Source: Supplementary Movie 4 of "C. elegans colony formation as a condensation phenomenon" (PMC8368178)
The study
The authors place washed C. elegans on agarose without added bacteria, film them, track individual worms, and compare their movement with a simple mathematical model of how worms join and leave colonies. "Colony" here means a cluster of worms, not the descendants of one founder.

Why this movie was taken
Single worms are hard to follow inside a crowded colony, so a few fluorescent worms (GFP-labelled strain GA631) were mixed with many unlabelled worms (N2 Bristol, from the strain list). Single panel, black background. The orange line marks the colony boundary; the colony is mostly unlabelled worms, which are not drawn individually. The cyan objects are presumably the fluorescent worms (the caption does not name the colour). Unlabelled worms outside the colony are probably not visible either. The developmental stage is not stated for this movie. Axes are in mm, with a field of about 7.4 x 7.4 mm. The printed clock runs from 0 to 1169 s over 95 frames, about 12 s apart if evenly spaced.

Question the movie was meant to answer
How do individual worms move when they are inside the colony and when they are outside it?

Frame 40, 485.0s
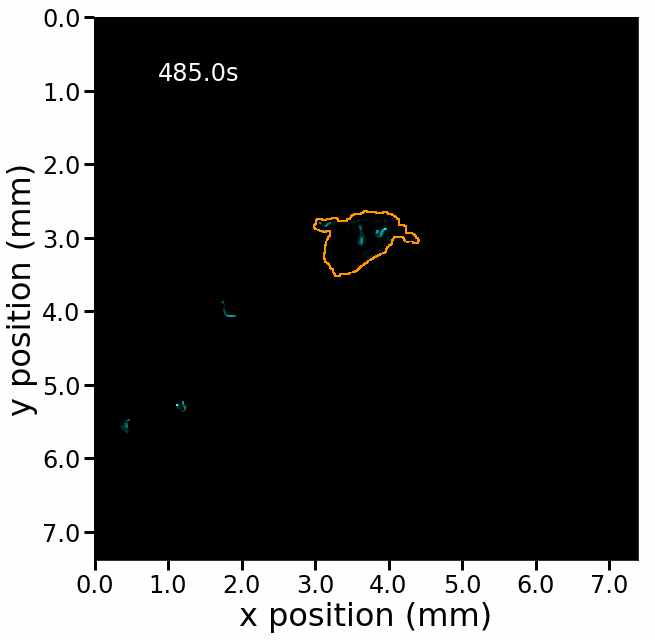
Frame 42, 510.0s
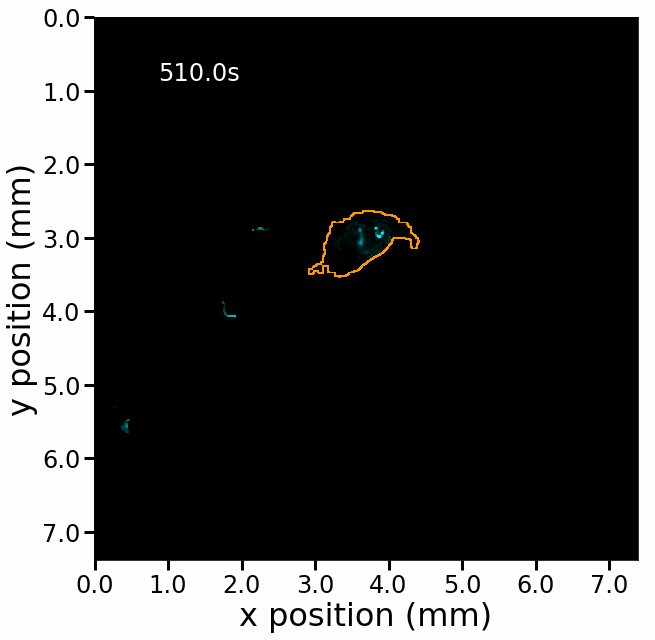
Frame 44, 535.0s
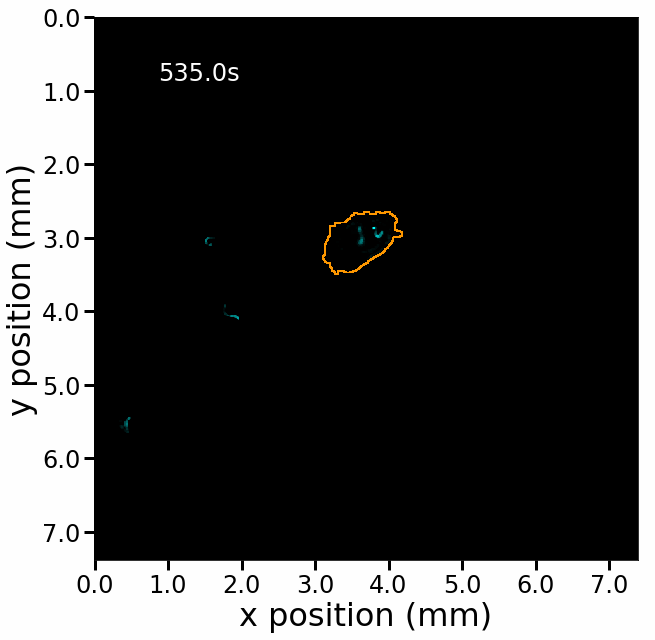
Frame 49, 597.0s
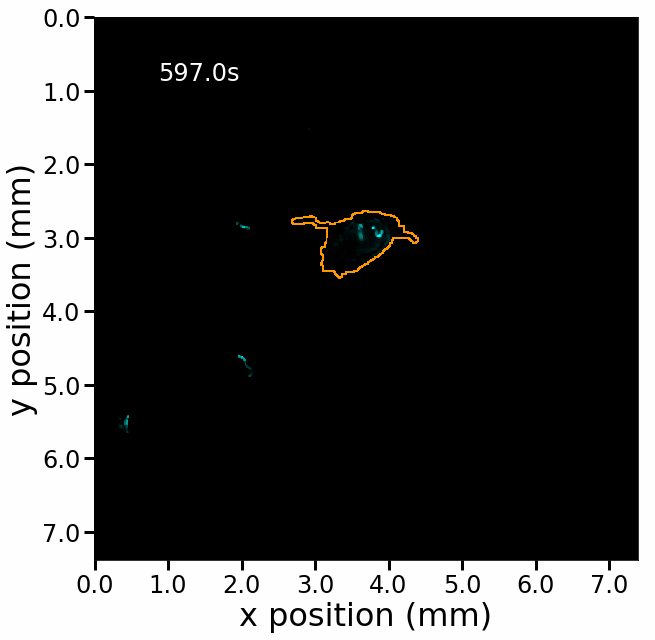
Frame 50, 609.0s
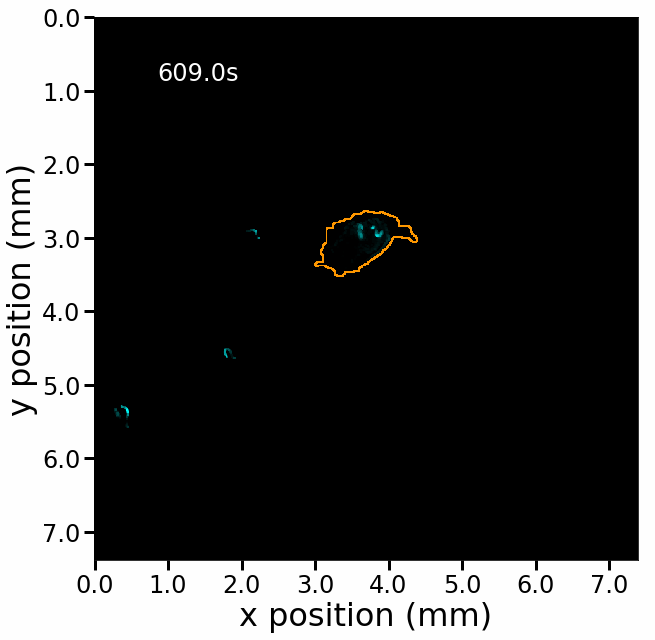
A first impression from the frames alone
A labelled worm's exit track is later occupied by a GFP-free projection. Seen: the leaver is in a lobe at 485 s and just outside on the same line at 497 s. At 597 and 659 s a slender GFP-free projection covers nearly the same strip, its tip overlapping the leaver's 497 s position. A shorter one on the same line is present from about 895 s to the end. The notes read this as one resting unlabelled worm but do not link it to the exit path. Inference: the leaver may have opened a preferred route (groove, water film or chemical trace) that an unlabelled worm then used, or it may have crawled along a worm already lying there undetected. Chance, or a fixed surface feature guiding both, is also possible.

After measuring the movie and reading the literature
Worm outline on an exit track, cause unknown
In one of three exits by glowing worms, a worm-sized projection without glow later appears in the outline on the same strip; the overlap is close, but the outline shows dark worms only when they are joined to the cluster, so it cannot show which worm was there first.

The test that would decide the matter could not be run: no raw brightfield is available here, and the movie draws unlabelled worms only when they are joined to the colony outline. Whether the unlabelled worm came after the leaver, or was there before it, is therefore unknown.

What is seen is sound. A GFP-labelled worm sits in a lobe on the left margin at 485 s and is just outside at 497 s. At 597 and 659 s a GFP-free projection about 0.47 mm long lies on the same line, its midline about one pixel away, covering 15 and 17 of the leaver's 31 pixels. From frame 73 a shorter projection stands at the same bearing but does not reach the leaver's position at 497 s. This is one exit of three; a second has only a brief lobe at frame 62, the third none.

The on-and-off appearance is probably segmentation. The two long projections have nearly the same shape (IoU 0.85) with an empty strip between them. The opposite arm repeatedly disappears and returns with similar shape, IoU 0.67-0.93 across seven gaps. In Movie 3 an object beside the colony stays within about 6 px for some 200 s while its label changes five times, although its shape varies more, IoU 0.62-0.95. Methods and Fig. 2a,b agree that joined worms are drawn as colony.

Why the projection lies on the exit track is open. By bearing alone the match is ordinary: rank p 0.15-0.40, and 28-71% of random bearings meet some later protrusion. A stricter control goes the other way. Sliding the leaver's outline round the margin, only 1 of 119 other positions, the adjacent one, matches as well. That is one event chosen after the fact among three exits, so it does not establish a route, but I can no longer call the overlap common. Chance (40%), a worm already lying there (25%) and a surface feature (17%) all precede a trail (10%). The thicker lobe at frame 40 and earlier small bumps fit a worm already present, yet no outline covers the strip before frame 40. The leaver appears to return elsewhere on the margin, identity inferred.

The source paper, all five figures viewed, does not examine exit tracks in what I read. The nearest other study opened finds pheromones unimportant for clustering on food. I score this low: a real overlap, n = 1, whose apparent order in time may be produced by the drawing.

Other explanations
(1) The unlabelled worm already lay there and the leaver crawled beside it: about 25%. For: exact overlap; the frame 40 lobe is 12-14 px thick against 7-8 px for most of the later projection; bumps at this bearing in frames 26-34. Against: no outline covers the strip in frames 1-39 or 41. (2) A fixed surface feature guided both: about 17%. For: the shorter projection keeps the same line to the end. Against: nothing in the movie shows the surface. (3) The leaver left a groove, water film or chemical trace that the next worm followed: about 10%. For: order of appearance in the outline, close lateral match. Against: 1 of 3 exits only; by nearest-neighbour linking the leaver itself rejoined at frame 52 at bearing 197 rather than 164 deg (identity inferred). (4) A labelled worm with dim GFP, or something else: about 8%; no cyan seen in the projection.

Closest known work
PMC8368178 (source, opened) is nearest: projecting and departing worms at the margin, and no directional bias towards colonies; exit-track reuse not examined. PMC6522220 (passages opened): tracks labelled worms entering and leaving clusters on food, pheromones unimportant for aggregation; no exit-track reuse in passages read. PMC7202895 (passages opened): swarms on food, capillary effects. PMC12757804 (passages opened): attractive extracellular material gathers starved worms over days; not minutes, not exit paths. PMC10940270 (abstract only): group movement of entomopathogenic nematodes. Left as new: one overlap without a shown cause.

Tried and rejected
My first verdict, that the overlap is no rarer than chance, rested on bearing alone; the position control (1 of 119) went against it, so I lowered the chance reading to 40% and withdrew "not supported". Bearing test, three exits: no excess. Movie 3, nine automatic candidates: of the eight ranked, p 0.19-1.0; frames 64, 68, 73 were one resting object relabelled and frames 6 and 12 looked like one worm, so it neither supports nor refutes. Misplaced box for that object corrected. One across-gap IoU of 0.0 (93-95) is void: the arm is absent at frame 93. Movie 1 and Movie 2 cannot test it.

